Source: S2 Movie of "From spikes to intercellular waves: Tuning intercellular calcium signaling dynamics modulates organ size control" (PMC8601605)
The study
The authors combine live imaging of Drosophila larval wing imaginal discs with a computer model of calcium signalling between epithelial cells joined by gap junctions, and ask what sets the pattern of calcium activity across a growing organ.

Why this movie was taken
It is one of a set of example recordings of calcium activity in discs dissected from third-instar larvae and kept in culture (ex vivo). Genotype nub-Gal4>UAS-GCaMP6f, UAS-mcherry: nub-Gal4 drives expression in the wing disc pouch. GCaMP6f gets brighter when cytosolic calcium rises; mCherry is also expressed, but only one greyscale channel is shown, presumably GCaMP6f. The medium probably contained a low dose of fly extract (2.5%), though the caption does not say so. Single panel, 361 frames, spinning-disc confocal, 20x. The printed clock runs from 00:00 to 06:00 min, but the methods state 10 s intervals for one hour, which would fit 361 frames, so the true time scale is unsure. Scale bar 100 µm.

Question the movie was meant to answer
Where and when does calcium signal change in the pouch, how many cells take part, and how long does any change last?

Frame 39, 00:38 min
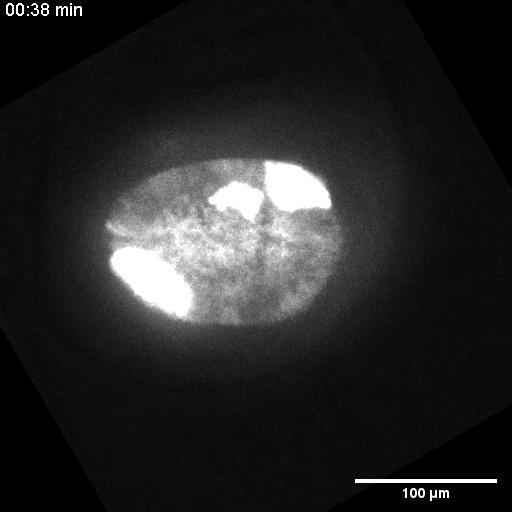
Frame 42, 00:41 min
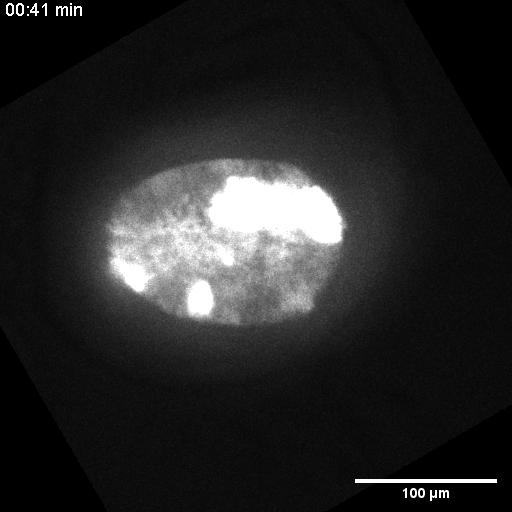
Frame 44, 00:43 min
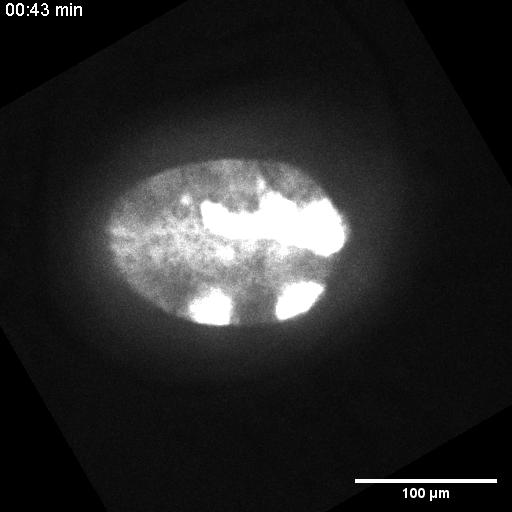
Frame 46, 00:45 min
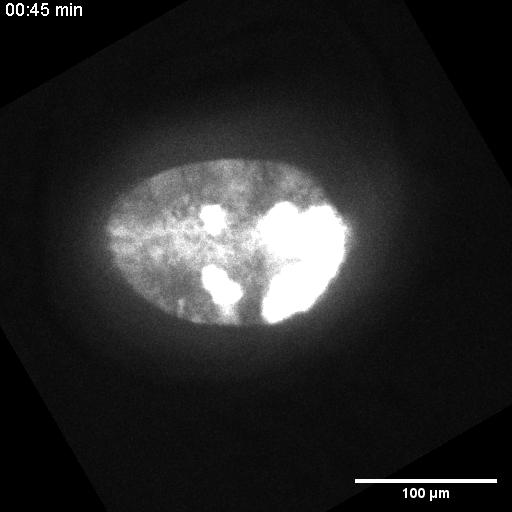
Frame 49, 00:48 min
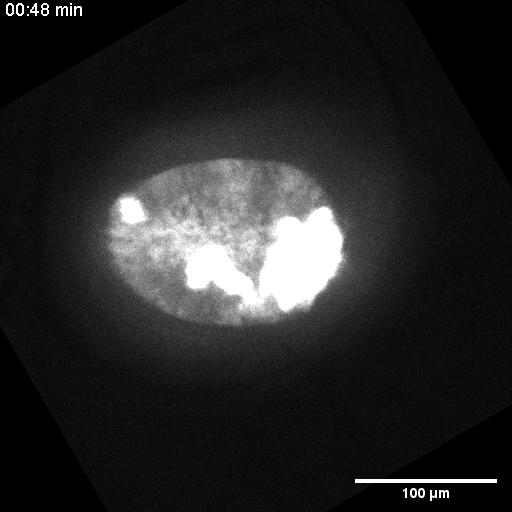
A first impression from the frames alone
Calcium fronts repeatedly stop on one fixed line, which is crossed only sometimes. Seen: active groups on the blunt side share almost the same straight edge at the stripe at 00:38, 00:45, 02:34, 04:11 and 06:00, agreeing within a few µm over more than 300 frames. Bridges form mostly when active cells lie on both sides (00:40, 00:47), and they are short-lived. At 04:16 part of the central-band group lies across the line. Stripe cells can also fire alone (03:32), so they are not incapable of release. Established: older dye-injection work reported restricted coupling at compartment borders. Inference: the stripe is a leaky barrier, perhaps the anterior-posterior boundary, that two inputs can overcome. Lower sensor level or out-of-plane tissue could explain its dimness but not easily why saturated fronts stop there.

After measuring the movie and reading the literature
Calcium waves slow or stop near one line
In one cultured fly wing precursor a few calcium waves, from both sides, ended near the same faint line, and in a second one waves slowed at a fixed line but crossed it, yet the stops in the first were not statistically rarer elsewhere and the line's identity is unknown.

The test that would settle this movie came out against a strong claim. Of 10 calcium events that began on one side only and approached the dim stripe, 1 crossed by 8 um, but crossing is also rare at several other parallel lines. Final edges lie somewhat more often near the stripe than chance (209 against 136 um, p=0.058), not at a higher threshold (p=0.18). With so few large events, a barrier is not established here.

What is seen is still worth recording. The stripe is fixed, and 12-26% dimmer than its flanks. One group, f142-160, starts at the blunt rim, sweeps that side and ends within +3 to -7 um of the stripe in 13 of 13 central rows, though 6 outer rows end further off. It remains saturated at its edge until it dies. A second, f242-266, ends near the stripe in 9 of 19 rows but reaches 8-28 um past it in 7, beside a group already lit on the far side. From the left, 3 of 8 traced fronts end at the line, one meets the other side there, and 4 die short. In 3 of 3 bridges, cells on the far side were already active, so 'crossed only sometimes' is not evidence of fronts breaking through. The 06:00 group is still growing at the movie's end.

The firmer result is in another movie. In S3, whose waves are stronger, all 8 waves have their largest delay between x=200 and 224 in the rows tested; median delay is 3.6 frames there and about 1-1.5 over most of the profile, and activity continues beyond. S4 gave no such line; S6, S7 and S13 could not be tested.

A poorly conducting zone near the stripe fits both discs, but a broader inactive region ending at the stripe, or chance, could explain the main movie. The mechanism is untested. The A/P border is a guess: the paper draws anterior left and posterior right, but no marker is present.

The source paper does not mention a boundary, and its simulated cells are unpatterned. The nearest paper opened, PMC5317010, reports waves confined by the pouch-hinge border; PMC4980486 reports waves crossing the whole pouch and stopping at inx2 clones. What remains new is a line within the pouch. It needs an en or ptc marker and many one-sided fronts.

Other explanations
(1) Broad poorly excitable region left of the stripe, ending at it (about 30%). For: at -12 and -6 um also no crossings (0/4, 0/10), few events there, lower left fronts die 16-35 um short. Against: mid-height left activity reaches the line, and f46-50 passes through the region.
(2) Self-limiting transients that ended there by coincidence (about 20%). For: all three population tests. Against: B ends along some 60 um of the stripe at full brightness; S3 has a fixed slow line.
(3) Optics: sensor level or out-of-plane tissue (about 5%). Against: dimming only 12-26%; the signal drops over tissue of normal brightness. Display saturation may sharpen edges. No repeated frames, small drift after f30.
(4) Refractoriness: the left was mostly silent before B, though f135-143 could account for a few rows.

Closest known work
Nearest: PMC5317010 (Balaji 2017; opened, passages): waves in cultured discs are confined to the pouch by dorsal and ventral hinge borders, even before folds form; patterned domains may restrict spread. Same: waves stop at a fixed border. Left as new: a line inside the pouch, crossed slowly in one disc and apparently not crossed from one side in another.
PMC4980486 (Restrepo & Basler 2016; opened, passages): a wave stops at an inx2 mutant clone edge; another runs roughly along A/P and recruits the whole pouch, so no absolute A/P barrier.
PMC8024891 (opened, passages; abstract): cells just anterior to the A/P border are more depolarised; no calcium-wave data in the passages found.
Dye-coupling work on disc compartments is recalled only; not found, not read.

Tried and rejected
Discordance maps did not isolate the line; the ratio threshold failed in the bright band and was replaced. Correlation maps of S3 and S4 showed no line; delay profiles in S3 did. Straddle counts, one-sided crossing at matched lines and edge clustering gave no unique minimum or significant excess. Event A was not used as a stop or a crossing because foci on both sides merge; D was dropped because the movie ends.

